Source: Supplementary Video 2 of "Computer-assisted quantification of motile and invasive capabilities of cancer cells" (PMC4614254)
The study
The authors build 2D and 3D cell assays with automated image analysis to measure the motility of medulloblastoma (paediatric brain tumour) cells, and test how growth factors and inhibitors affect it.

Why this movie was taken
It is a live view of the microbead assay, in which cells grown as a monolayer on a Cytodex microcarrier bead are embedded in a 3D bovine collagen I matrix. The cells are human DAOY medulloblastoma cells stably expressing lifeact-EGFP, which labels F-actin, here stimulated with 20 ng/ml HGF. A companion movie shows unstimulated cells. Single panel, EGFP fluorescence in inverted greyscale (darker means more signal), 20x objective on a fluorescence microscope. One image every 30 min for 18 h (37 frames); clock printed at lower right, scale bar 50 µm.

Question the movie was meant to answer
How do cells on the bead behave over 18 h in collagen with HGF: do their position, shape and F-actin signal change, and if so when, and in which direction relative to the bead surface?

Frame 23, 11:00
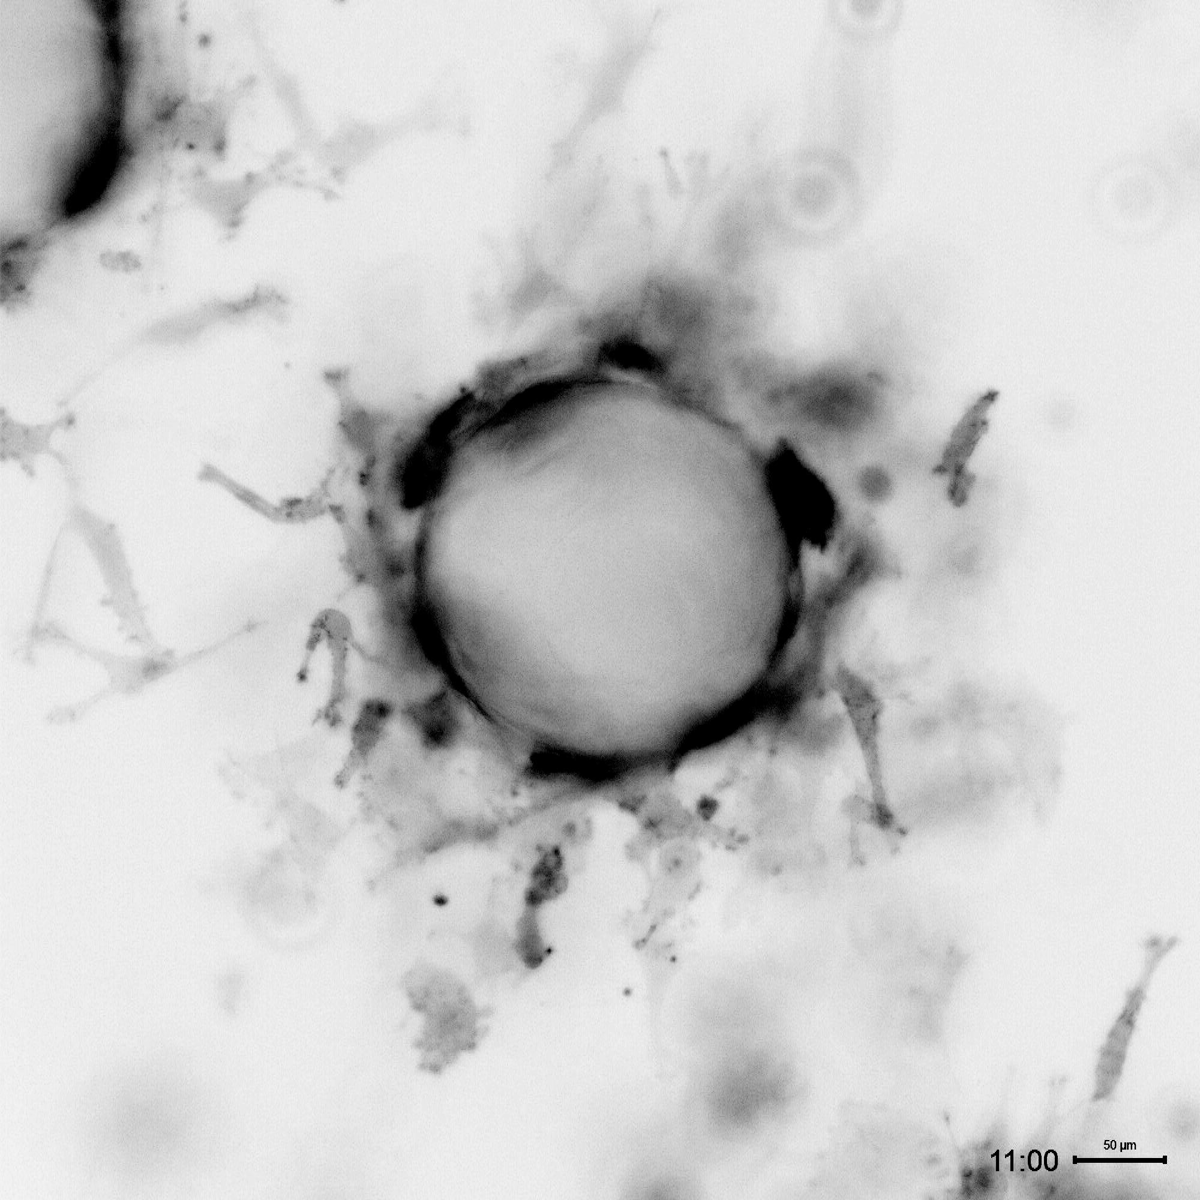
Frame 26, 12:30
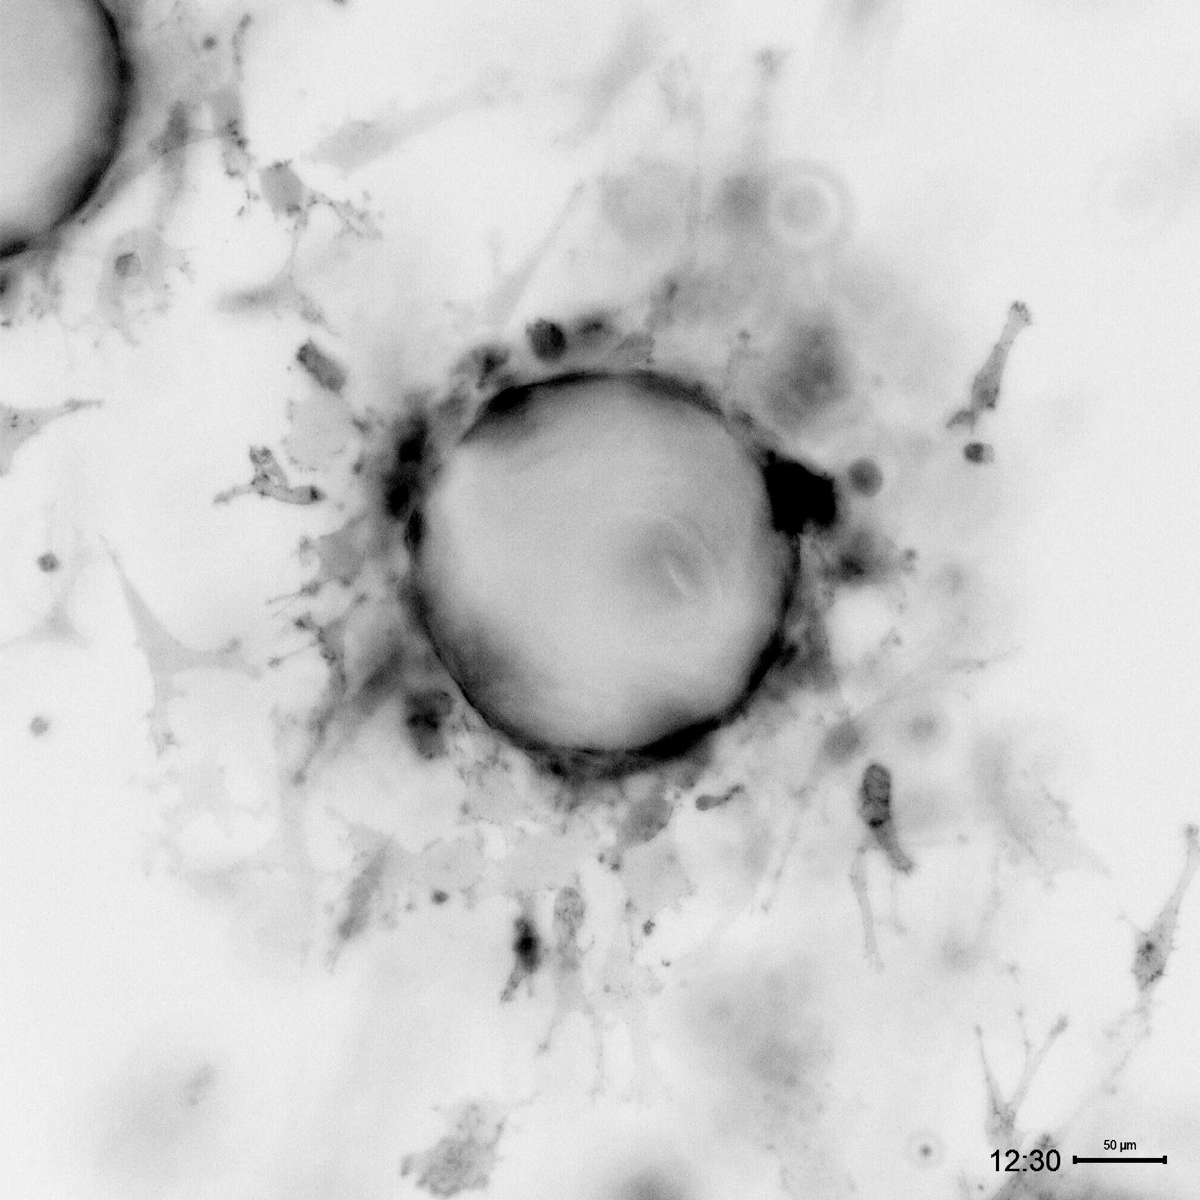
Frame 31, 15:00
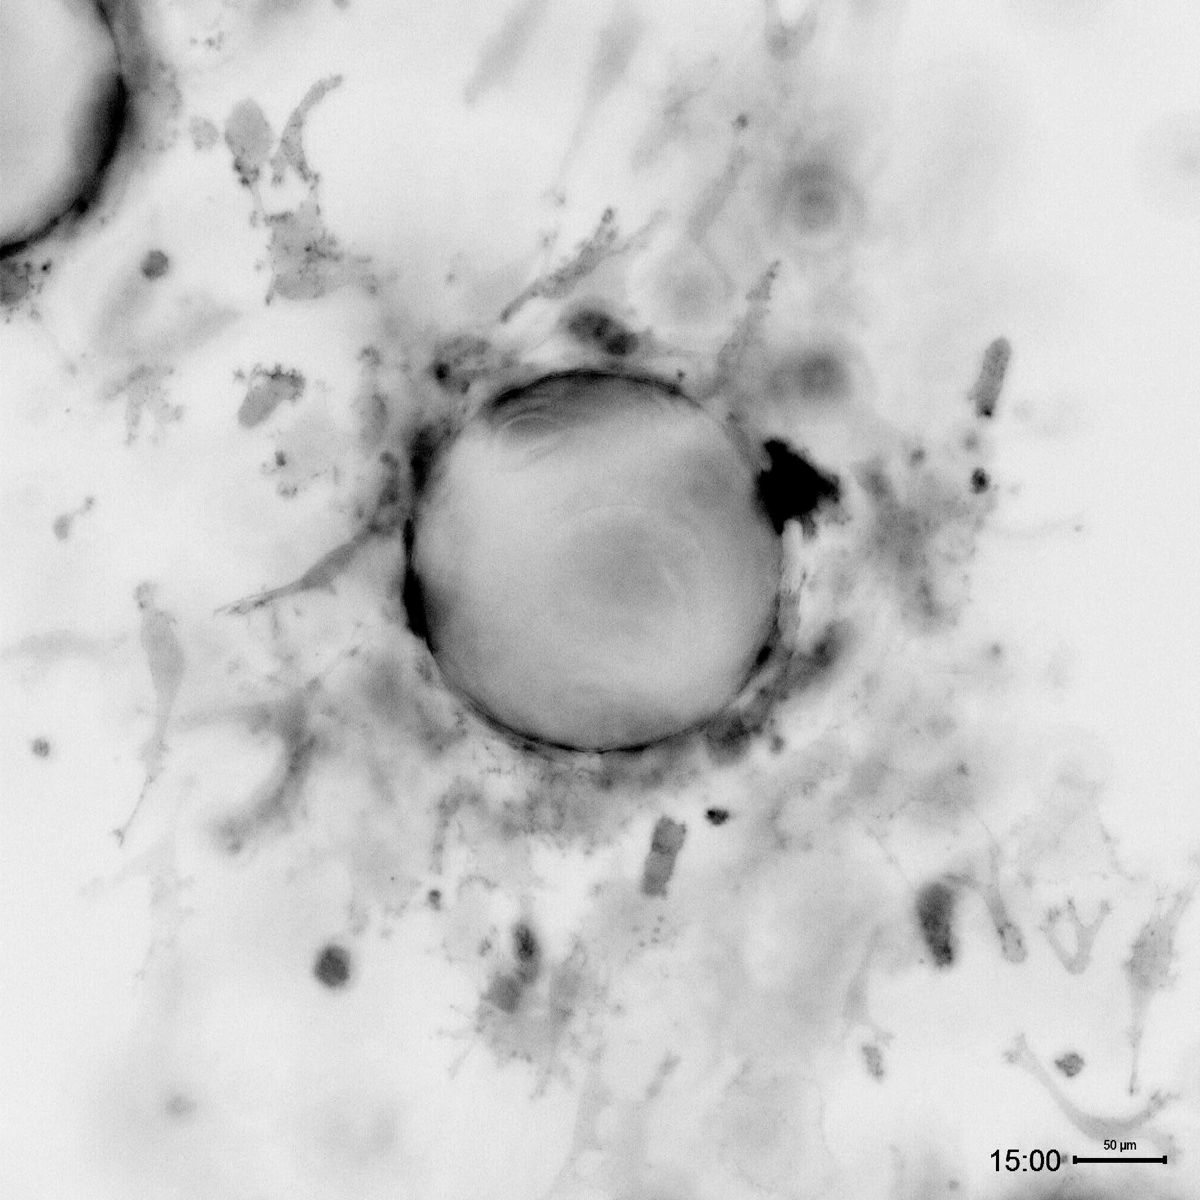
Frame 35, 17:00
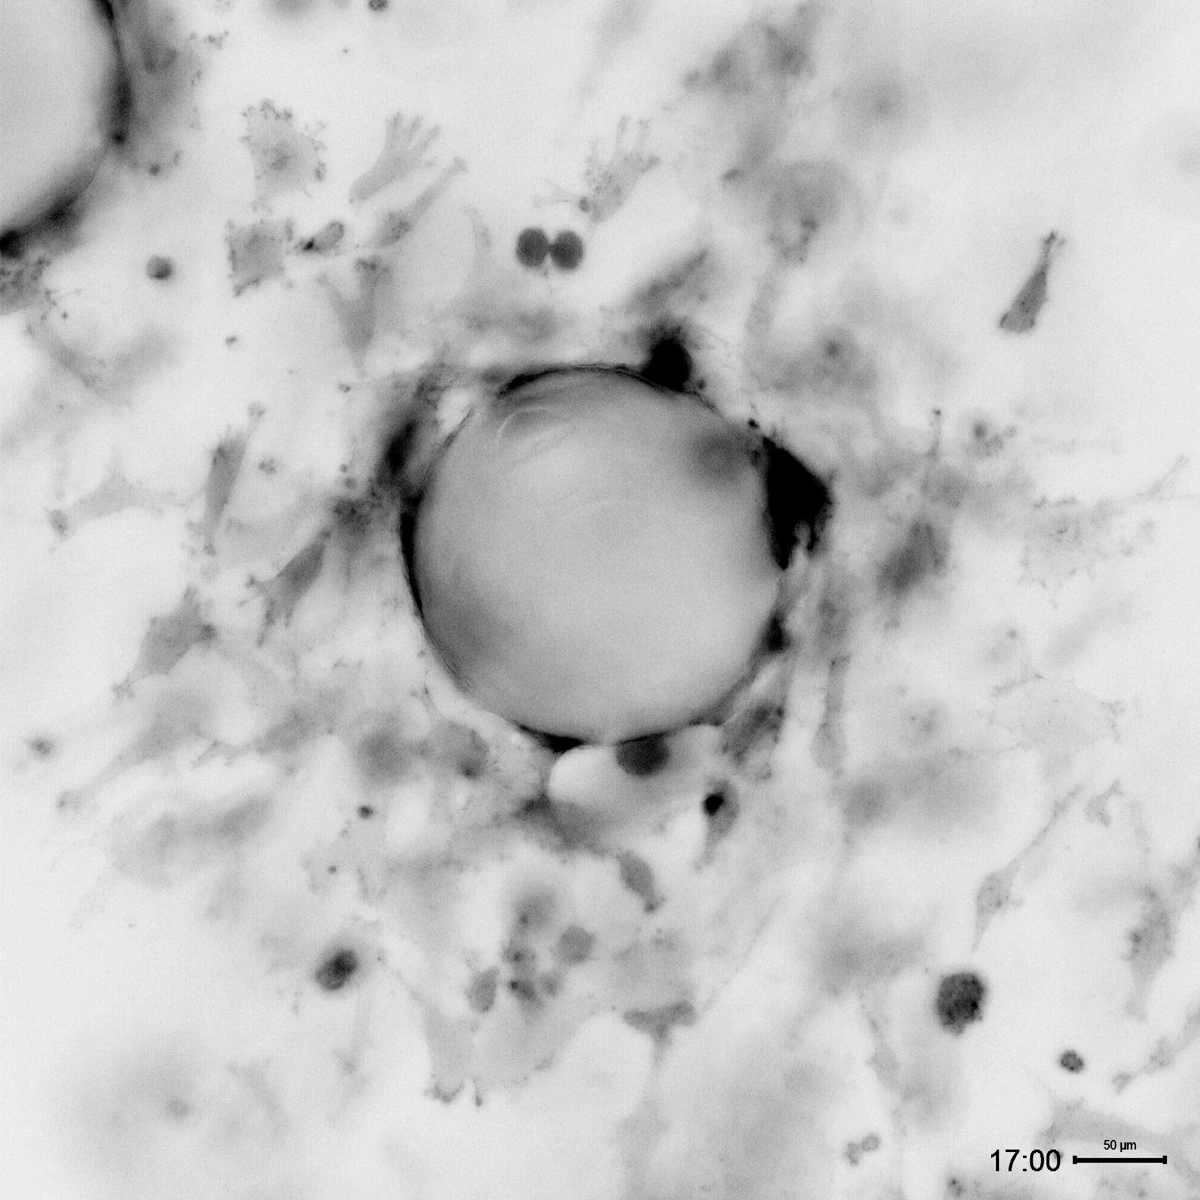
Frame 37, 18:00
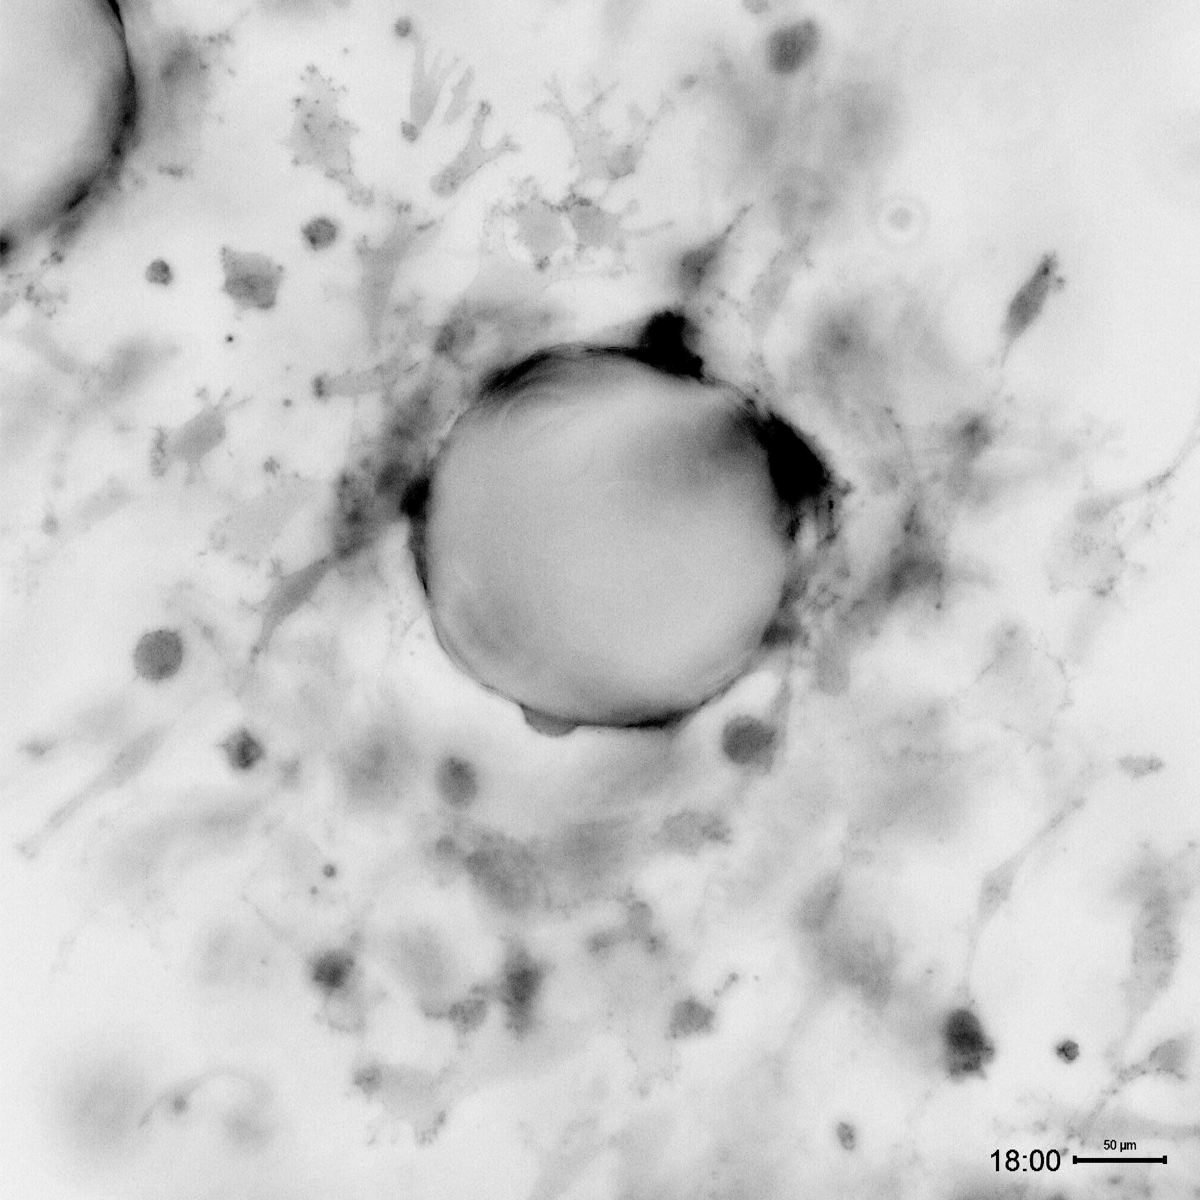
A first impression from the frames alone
A pale, sharply bounded pocket opens under the bead before the bead shifts away from it. Seen: a small gap, paler than the surrounding gel, appears beneath the bead at frame 33 and grows into a rounded pocket by frame 35 with a blurred round cell beside it; by frame 37 the bead has moved about 10 µm away from this side and the pale zone is wider. Inference: the gel or cell sheet may have separated from the bead first, freeing it to be pulled by cells on the other side. This ordering suggests adhesion failure followed by movement. Matrix degradation, a fluid pocket, a bleb or a focus change are alternatives.

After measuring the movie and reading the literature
A cell-free gap opens beside a moving bead
In one movie of one bead, a smooth-edged space empty of cells opens under the bead that cancer cells are leaving and spreads round its lower-left side, but the bead was already shifting by a few micrometres before the space was clear, so the movie does not show that detachment came first and freed the bead.

What cannot be tested comes first: collagen is invisible in these movies, there is one focal plane, one DAOY+HGF bead and no perturbation. The cause of the pocket is therefore inferred.

The pocket is real, on 1 of 4 beads. By 16 h most DAOY cells have left the bead. A faint slit at frames 31-32 becomes a clear space at frame 33, a rounded one at frame 35 and a wide lower-left crescent at frames 36-37. Its largest connected area rises from about 140 to about 3,900 µm². It is not brighter than ordinary empty gel: it is darker than the far background at frames 33-35 and equal to it later. So absence of cells is shown; absence of collagen is not.

The bead moves. Over frames 35-37 it rises 8 µm by circle fit and 9.7 by its lower edge, and goes 4.7 µm to the right, while a patch on the neighbouring bead stays within 2 px vertically per step. The radius is nearly constant. A wrinkle inside the bead mostly agrees but disagrees at frames 32-33, so some rotation or tilt is likely.

The order is not clean. The bead also rose 4-6 µm at frames 30-32, before the clear pocket, although it had sunk 1-3 µm just before, leaving a net rise of about 3 µm. It then moved only 1-3 µm while the pocket grew. The far wall moved outward chiefly at frames 34-35, not at 33-34, and came partly back at 37. Adhesion failure freeing the bead is allowed; bead movement opening the slit is equally allowed.

Best account, about even odds: uneven pulling separates the bead from the layer below. The dense block at upper right cannot be named as the puller, because it largely moves with the bead. Smooth cap-shaped cells face the space, which suggests they have nothing to hold. Proteolysis is the main rival: the authors' reflection images show both densified and degraded collagen near DAOY beads. Vacated but intact gel remains possible.

No comparable pocket appears in 0 of 3 other bead movies' counts; UW228+HGF may drift similarly without one, by a crude measure. No link to HGF can be claimed.

The passages, figures and legends examined do not report it; Figs 1, 2, 5, S3 and S4 were not opened as images. The nearest opened work is the source's own Fig. S2 and PMC4791242 on spheroid contraction. What is left is a modest single case, and a caution that a reference bead can shift by about 10 µm. Collagen reflection with tracer beads would settle it.

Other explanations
(1) Cell departure plus collagen degradation: about 28%. For: reflection images of DAOY on beads show local degradation and tunnels. Against: area jumps from hundreds to over 3,600 µm² in one 30 min step with bead motion. May act together with pulling. (2) Cells merely vacate the zone and gel remains against the bead: about 14%. For: pocket brightness equals ordinary empty gel; lifeact cannot show gel. Against: smooth curved wall and cap-shaped cells. (3) Bleb, vacuole or unlabelled cell: about 4%. For: smooth round left wall at f35. Against: merges into a long crescent at f36. (4) Focus change, bead rotation/tilt or stage drift as the whole cause: about 4%. For: single plane, nearby cells blur at f35-37, wrinkle patch disagrees with fit at f32-33. Against: radius constant within about 1%, neighbour-bead patch nearly still in y, bead edge stays sharp.

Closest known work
Nearest opened: PMC4614254 (source; passages a check, Fig. S2): same cells and beads, local collagen densification, degradation, tunnels; what is left as new is one pocket at the bead interface with stepwise bead movement. PMC4791242 (opened by word search only): by its abstract, fibrosarcoma spheroids exert large contractile forces on collagen before invasion; passages returned for gap/detach/void/hole/degrad describe no interface gap. Abstracts only, not opened: PMC7192581 and PMC4896628 (spheroids pull on collagen), PMC5635002 (traction irreversibly remodels collagen). No title or opening returned in seven searches described a pocket beside a moving bead; this is a limited search.

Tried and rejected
Circle fits from a bad centre failed for f24-27 (R 205-213); refitted backwards from the end. Before f24 the fitted radius shrinks under thick cells, so earlier bead motion was not used. Neighbour-bead arc fits were unstable, replaced by patch matching. Far-field patch matching is a weak drift control alone. Mask centroids failed for unstimulated DAOY and are rough for UW228+HGF. The threshold measure misses the f31-32 slit, so pocket onset is f31-32 by eye and f33 by threshold. The block as a fixed anchor pulling the bead was rejected as unshown, because it moves with the bead.

